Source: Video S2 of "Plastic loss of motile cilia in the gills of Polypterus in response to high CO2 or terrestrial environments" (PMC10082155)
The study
The authors keep the amphibious, air-breathing fish Polypterus senegalus in normal water, on land or in high-CO2 water, and compare the gills by electron microscopy, staining and RNA sequencing.

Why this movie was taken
It examines the surface of gills cut out of the animal. Polypterus blood cells, collected at decapitation, were dropped onto the gill surface as visible tracers of the surrounding fluid; the gills were first checked for bleeding of their own. There is no fluorescent marker; colours are those of ordinary light microscopy. Judging by the frames, there are at least two views in sequence: a close-up of gill edges on a pale background (probably the compound microscope), then a low-magnification view of the gill on a dark background (probably the stereomicroscope). Playback is accelerated; the paper gives 10× and 4×, but which applies to which clip is unclear. The rearing condition of the donor is not stated for this movie, probably normal water. No clock or scale bar is visible in the frames supplied.

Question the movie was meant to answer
Is there any fluid flow at the surface of the excised gill, and if so, what is its pattern?

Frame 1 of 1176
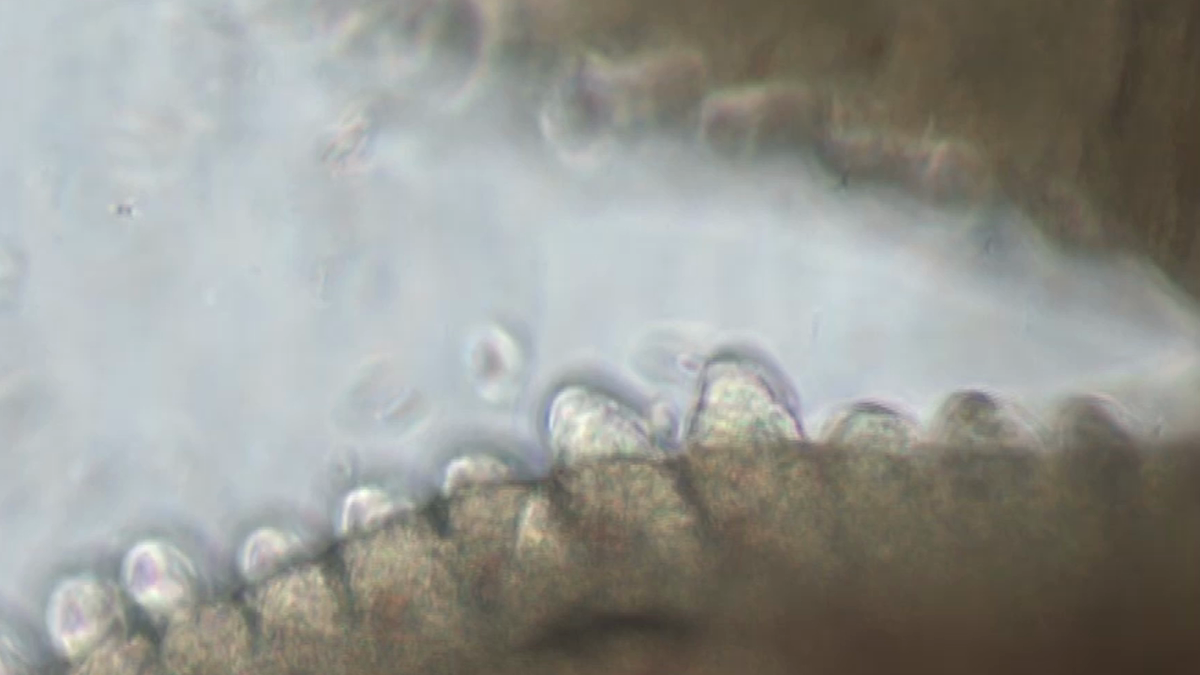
The gill is a folded exchange organ. Its filaments carry rows of thin lamellae, where blood passes just beneath an epithelium and trades oxygen, carbon dioxide and ions with the water. In the living fish, the mouth and opercular pumps drive water between these folds, while the heart drives the blood. Excision removes both pumps, so sustained, directed fluid movement along the surface would need a local motor, most plausibly beating cilia on epithelial cells. Drift, settling or currents left from adding the blood must be excluded.

Here two gill edges enclose a narrowing, water-filled cleft. The nearer edge is divided into blocks by dark clefts and carries a row of rounded projections, probably lamellar margins seen in profile, though some could be swollen epithelial cells. Oval cells with a denser centre lie free in the cleft, as expected of the nucleated red cells added as tracers. A few sit close to the projections, within reach of any near-surface current, while others lie farther out and can report how far it extends.

The epithelial outline looks continuous, but that does not establish that its cells are active. No cilia are resolved, and a single frame cannot show flow; the test is whether tracers follow consistent paths along the surface.

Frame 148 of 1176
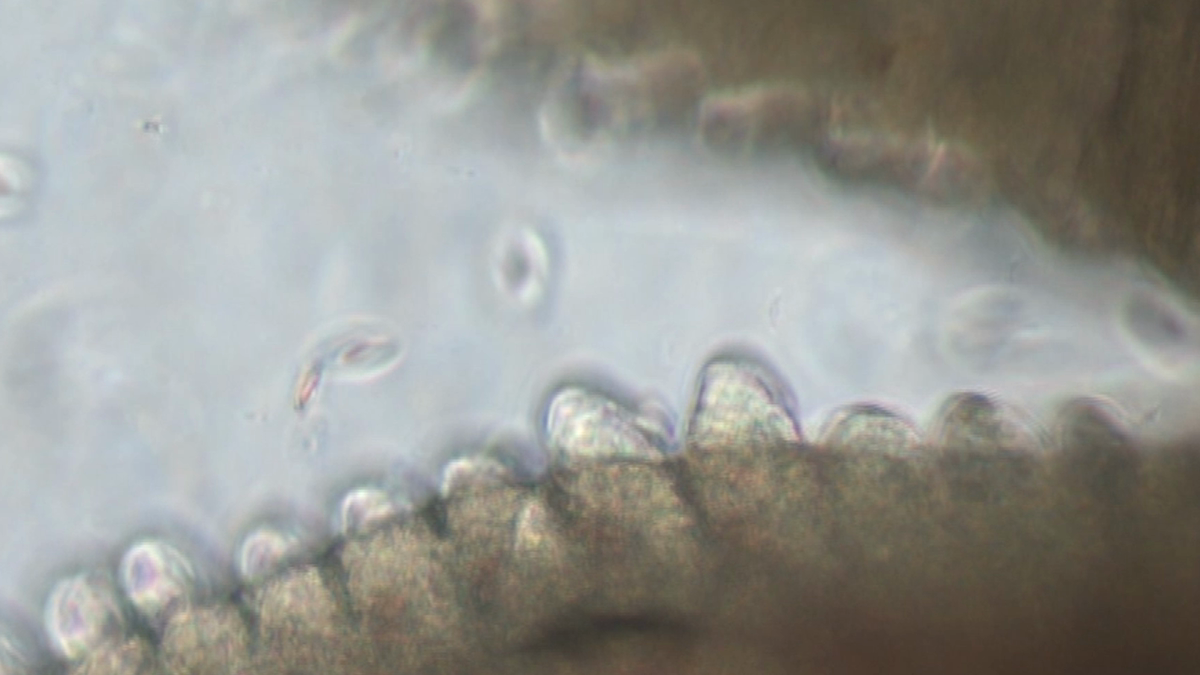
The fluid beside the excised gill is moving although its mouth pump and heart are gone, and it is not moving uniformly. Tracer cells in mid-cleft drift slowly and steadily away from the nearer edge toward the opposite one, and a small particle near the opening drifts likewise. Both tissue edges stay put, so this is not stage movement.

Along the epithelium, one stretch is far faster. A small cell beside the tallest projection first creeps across its neighbour at about the mid-cleft pace. It then shoots past the next, lower projections toward the wide opening at more than ten times that pace, swings out from the surface and slows beside a drifting cell. Meanwhile, other blood cells come into view at the narrow end.

Fast movement next to a stationary wall favours a motor at that wall, probably cilia, since passive flow through a cleft should be slowest there. The mid-cleft drift could be a return current or residual mixing. This is one cell on one route, its depth above the surface is unknown, and no beating is resolved.

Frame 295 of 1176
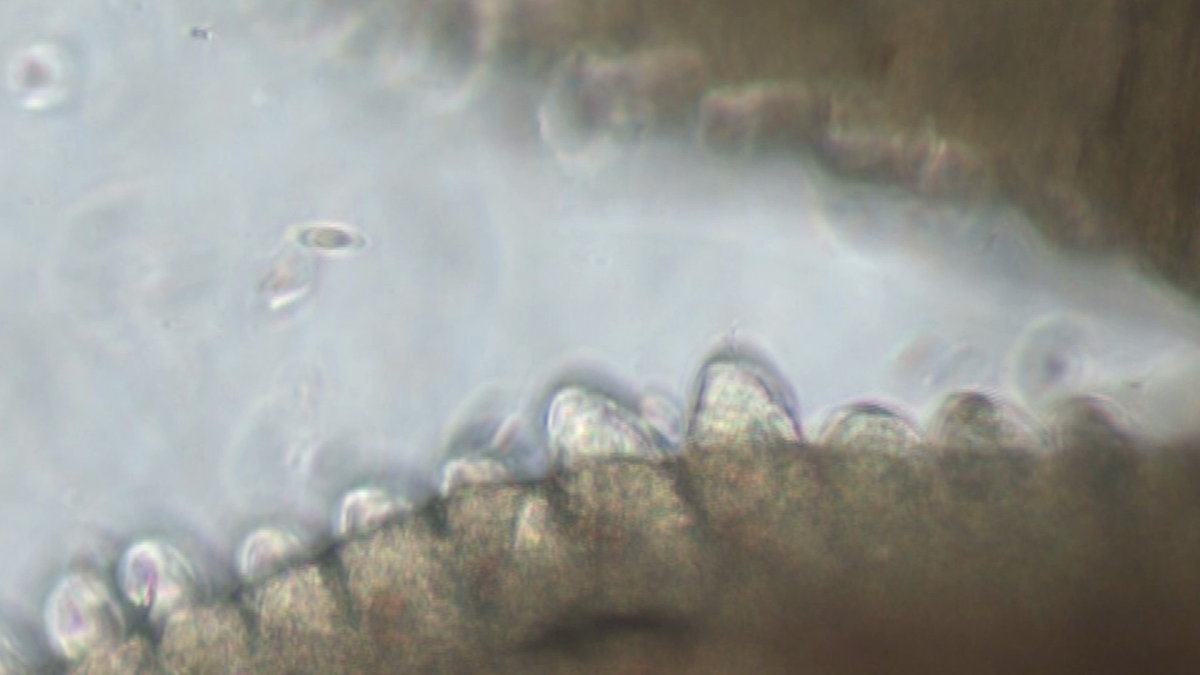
The water in the cleft now looks like a slow recirculating current rather than a one-way drift. Blood cells at the narrow end approach the nearer gill edge and shift along it toward the wide opening. In mid-cleft, one cell crosses to the opposite edge, where it can no longer be separated from the tissue. It veers slightly toward the narrow end on the way, as does a small particle higher in the opening. Together these paths form much of a loop, although its return along the opposite edge is not seen.

Opposite directions at the same time, beside stationary tissue, argue against settling or bulk drift. The adjoining pair of tracers travels together while one oval cell turns edge-on, probably rotated by local shear.

A ciliated epithelium driving fluid along its surface in a confined space could produce such a return, but a decaying eddy remains possible. The tracers followed here move at comparable speeds, so they do not strengthen the earlier claim of faster near-surface transport.

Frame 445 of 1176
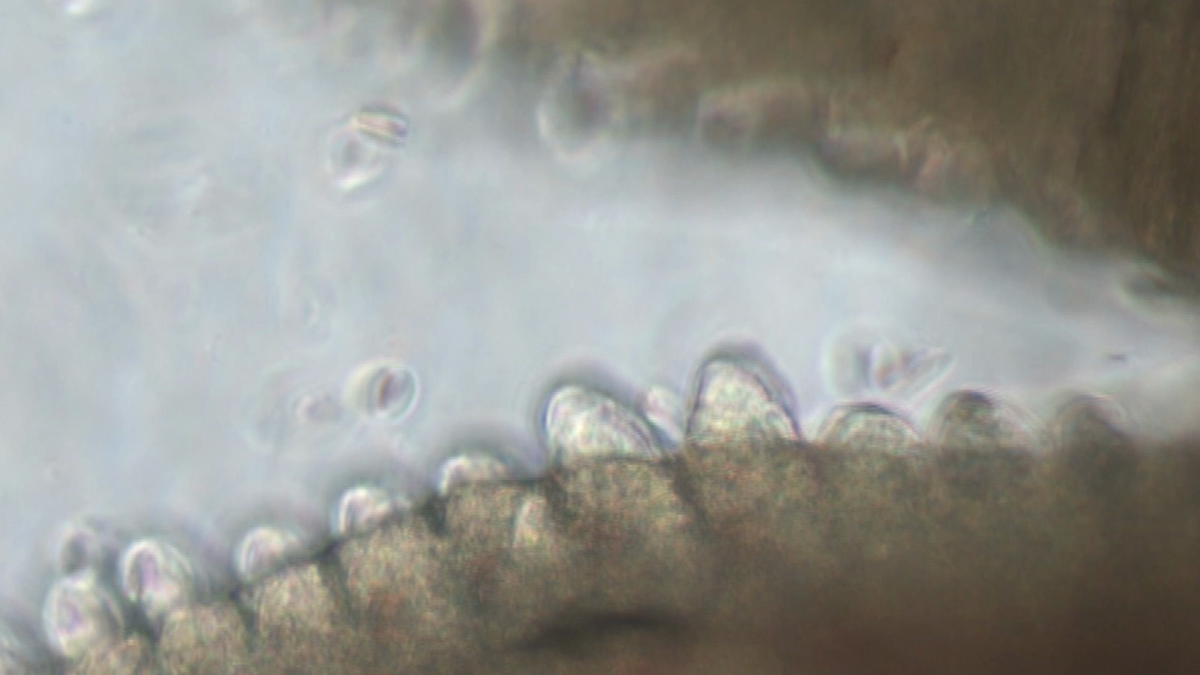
The fluid beside the gill keeps circulating in the same sense, with little sign of running down. Blood cells along the nearer edge still move toward the wide opening, while the adjoining pair crosses steadily to the opposite edge, tilting and veering toward the narrow end. Viscosity should quickly damp a small eddy in a cleft this narrow, so the persistence favours a continuing drive, probably cilia, although a larger bath current could also sustain it.

Transport along the epithelium is uneven. A cell from the narrow end appears to move quickly over the low projections, then joins another and nearly stalls before the tallest one. Beyond that projection, a second cell starts slowly beside the surface, then speeds up as it lifts away and nears a blurred, almost stationary cell, probably at another depth. The projections may shelter pockets of fluid, or ciliary drive may be patchy. Near-surface flow is therefore not uniformly faster, as frame 148 suggested. No cilia are resolved.

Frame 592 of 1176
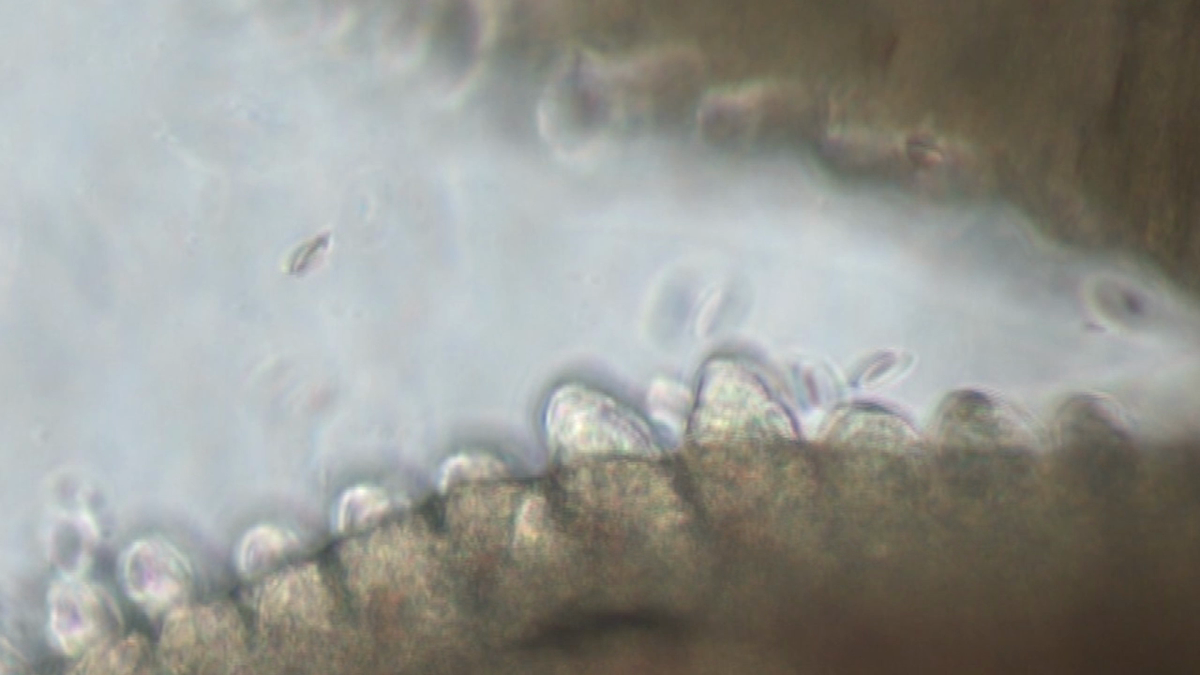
The current still carries tracers through the same turn: away from the nearer gill edge, then across the cleft. The oval cell that had lifted off the surface first moves toward the wide opening and outward, then curves into an almost direct crossing, slowing to about two-thirds of its starting speed as it turns edge-on, probably rotated by shear. The adjoining pair ahead of it reaches the opposite edge and is lost against the tissue. Near the narrow end, another cell comes clear of that same opposite edge and edges into open water, which is how a return leg would end, although no cell is followed along it.

Beside the tallest projection, the two stalled cells barely move for most of the interval, then shift toward it; the leading one settles into the notch at its base. This supports a sheltered pocket with weak or intermittent flow, although adhesion could also delay cells. Meanwhile, a blurred object appears above that projection, probably one cell whose image is doubled by defocus, rising or sinking into view, so the flow is likely three-dimensional. Continued circulation fits ciliary drive, but does not exclude a wider bath current.

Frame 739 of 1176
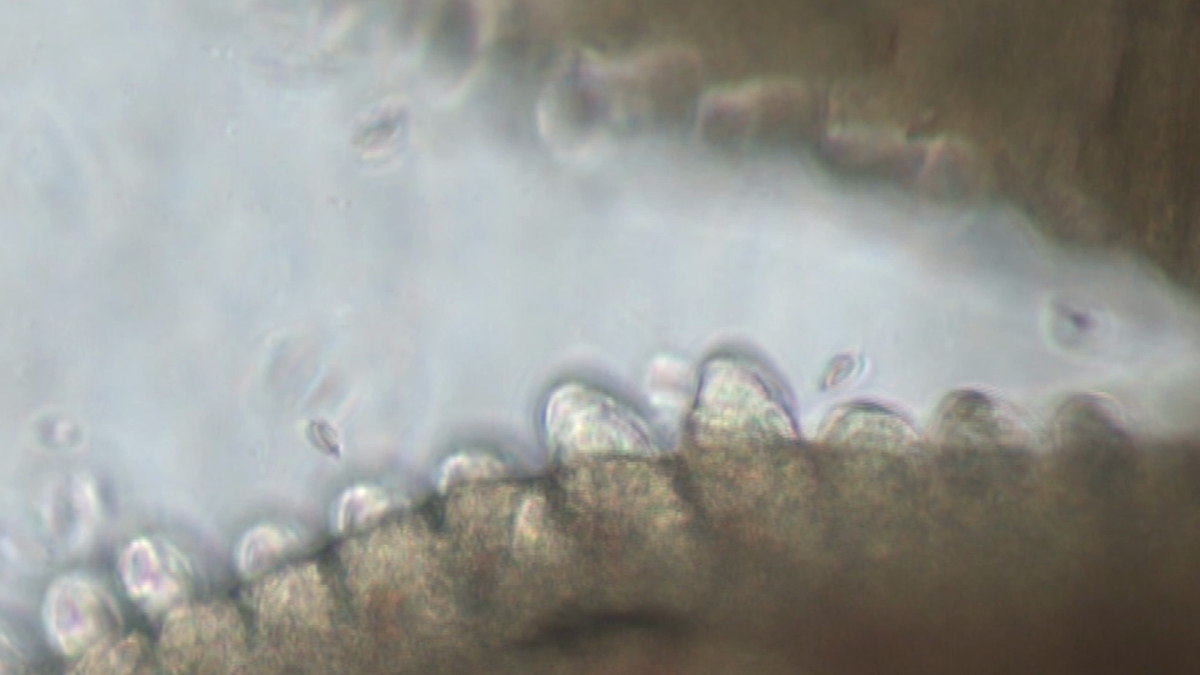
The circulation now shows an inflow feeding directly into the fast stream along the epithelium. The blurred cell above the tallest projection is drawn down into the gap between the two tallest projections, crosses the lower of the two, and shoots past the low projections toward the wide opening as a sharp, turning cell. There it travels at roughly ten times the speed of the oval cell still crossing to the opposite edge, then slows as it clears the surface. Another cell, from the narrow end, also edges toward the nearer surface. Continuous water requires such replacement wherever a surface pump carries fluid away.

This is the same stretch where the first cell raced before frame 148, so the fast strip has a fixed place on the tissue. The leading stalled cell meanwhile leaves its notch and creeps across the tallest projection, which argues against firm adhesion; its follower barely advances, so slow pockets lie right beside the fast strip. Fast movement beside stationary epithelium again favours cilia, still unresolved, over a bath current, though flow squeezed through a gap could also speed up.

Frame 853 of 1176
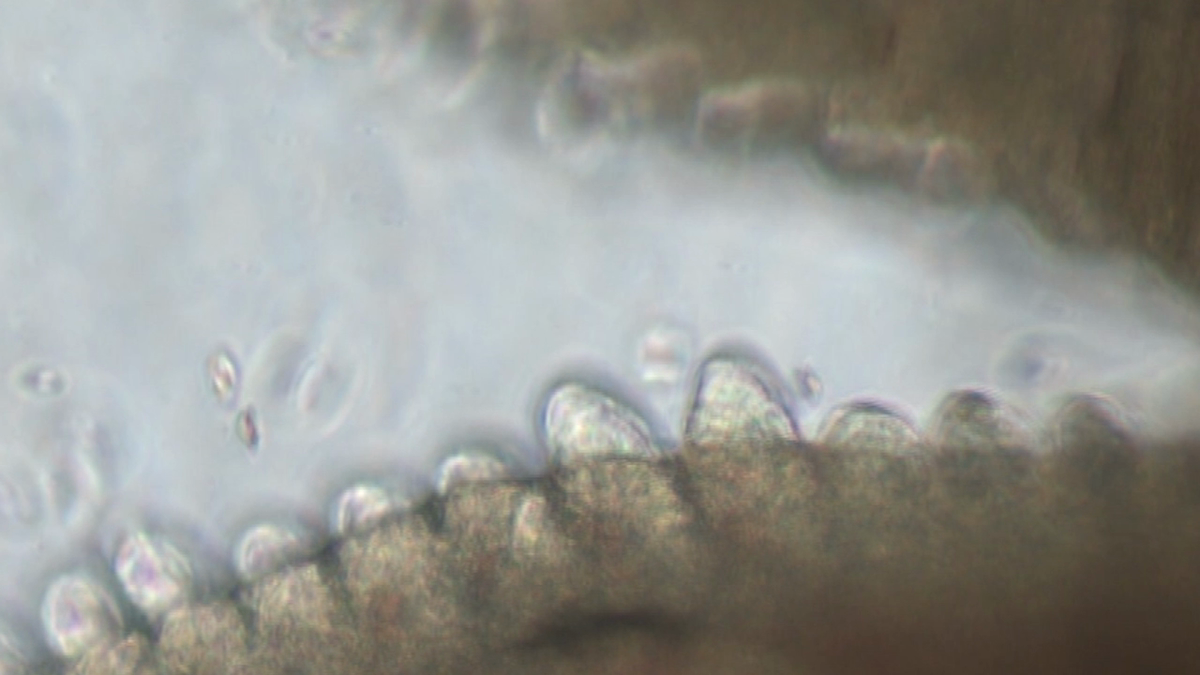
The circulation now sends a second tracer along the route the sharp cell took, which points to a stable current rather than erratic leftover mixing. The sharp cell turns outward and drops to a small fraction of its peak speed. A second cell, probably the one that had left the notch and crossed the tallest projection, comes out beyond the neighbouring projection, races past the same low projections at about ten times the mid-cleft pace, follows just inside the first track and slows about tenfold as it lifts away. Transport is thus fastest in one strip of epithelium, as expected of a motor at the wall, probably cilia, though no beating is resolved and a steady bath current could also shape such paths.

Supply continues too: a cell from the narrow end drifts toward the nearer edge and the wide opening, losing focus, while the older crossing cell merges with the opposite edge. The remaining stalled cell creeps into the notch beside the tallest projection, so slow flow there recurs. A pale rounded body lodged between the two tallest projections since the start keeps lifting slowly out of that gap; it could be a trapped blood cell or an epithelial cell being shed.

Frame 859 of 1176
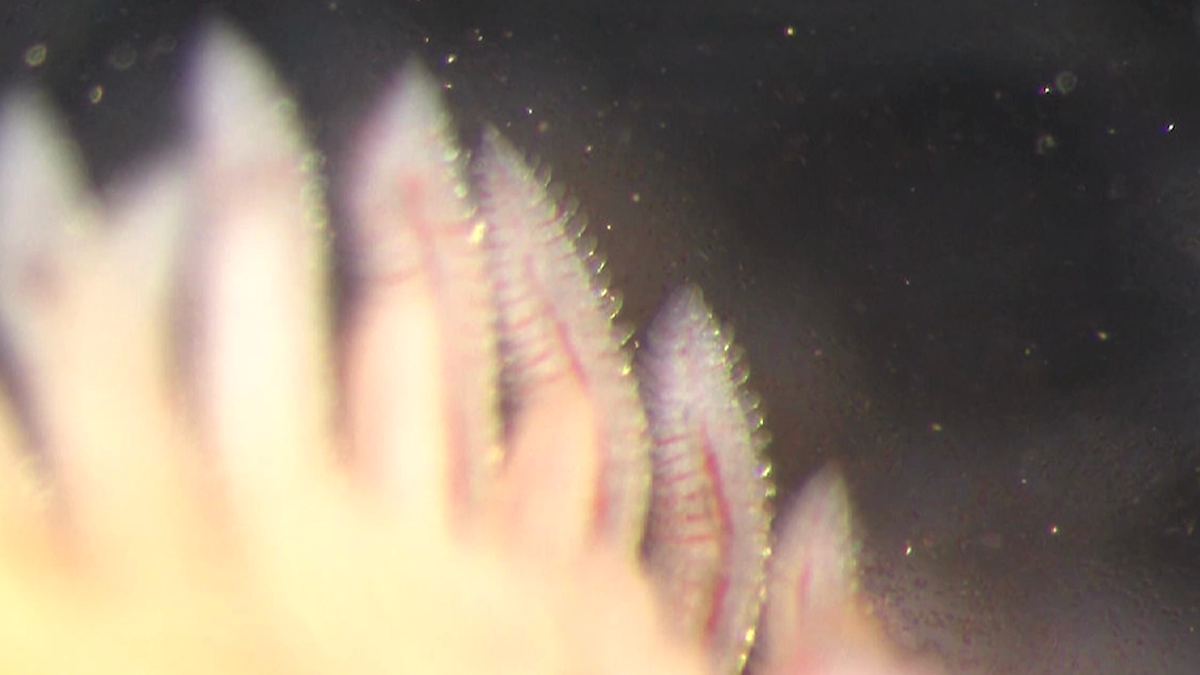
The excised gill is now seen as a whole organ in a separate recording, so none of its cells can be matched to the cleft tracers, which had not measurably moved just before the cut. Tapered filaments rise from a pale base, probably the gill arch, and carry regular rows of small projections along their edges. This repeating pattern strengthens the view that the rounded projections in the close-up were lamellar margins rather than swollen cells.

Red lengthwise vessels with rung-like side branches show that blood remains inside the filaments, and no obvious plume leaks from them. Without a heart it is probably residual.

Bright specks, probably blood cells mixed with debris, lie around the tips and in the open water beyond. One frame of this view cannot show flow. If specks follow consistent paths along filaments here, the current is not merely an eddy of the narrow cleft; uniform drift would instead suggest bath movement.

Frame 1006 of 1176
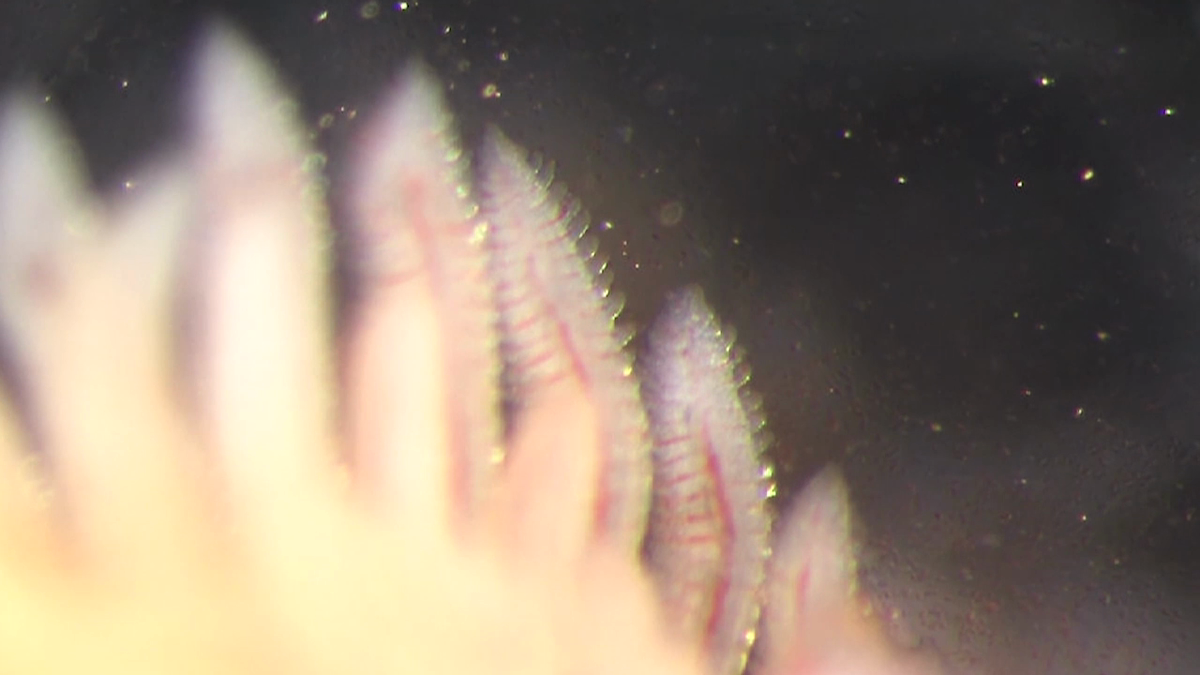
Water now moves around the whole gill in an organised pattern that a uniform drift of the bath would not produce. Specks in the open water approach the lamellar row of the filament whose lamellae are seen most clearly in profile; some come past the tip of its shorter neighbour and slow as they near the lamellae. Meanwhile, a blurred particle, probably a cell or clump, appears at that filament's tip and moves steadily outward, and others stream off from between neighbouring filament tips. Near these tips the specks typically travel about three times as fast as those far from the gill, which creep in much the same tipward direction.

Drawing water in along the lamellar margins and releasing it fastest near the tips fits a local pump spread over the epithelium, probably cilia, and makes an eddy confined to the close-up cleft less likely. The filaments and lamellae stay still, so tissue movement is not the motor. The slow, shared motion farther out could be the outer part of the same circulation or a weak bath drift added to it. Convection from the lamp remains possible, cilia are not resolved, and no single particle is followed from inflow to outflow.

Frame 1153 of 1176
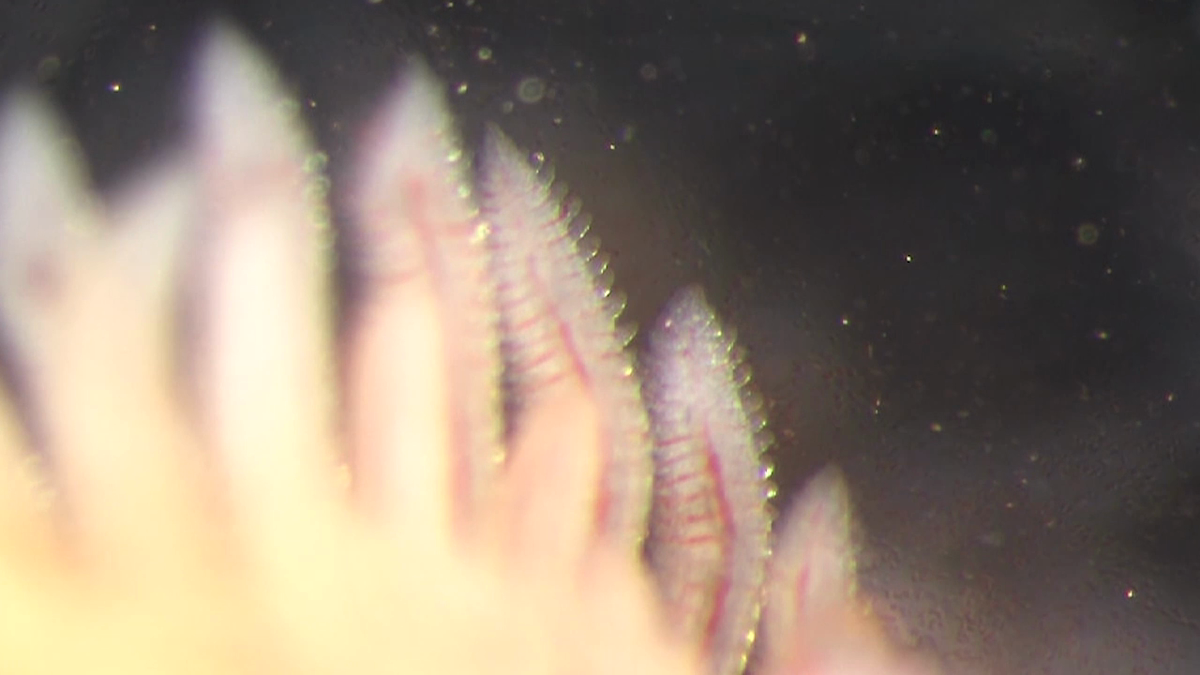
The gill keeps drawing water toward its lamellae and expelling it past the filament tips, and the outward leg can now be followed. A blurred particle, probably a blood cell or clump, comes into view beside the upper lamellae of the best-resolved filament and drifts steadily past the level of its tip into open water. Another leaves the tip itself on a similar course. A third, lower and farther from the lamellar row, moves the same way at about half that speed before fading from focus, while a small speck approaches the lamellae from outside. A bright particle also slides across the tip region of the shorter neighbouring filament.

Far from the filaments, specks creep tipward at only about a third of the speed near the tips, so bath drift alone is a poor explanation. Motion concentrated near a still, heartless gill best fits epithelial cilia, though none are resolved and lamp-driven convection remains possible. If ciliary, this flow could renew the unstirred water at the exchange surface when ventilation pauses; that benefit is my inference and is not tested here.

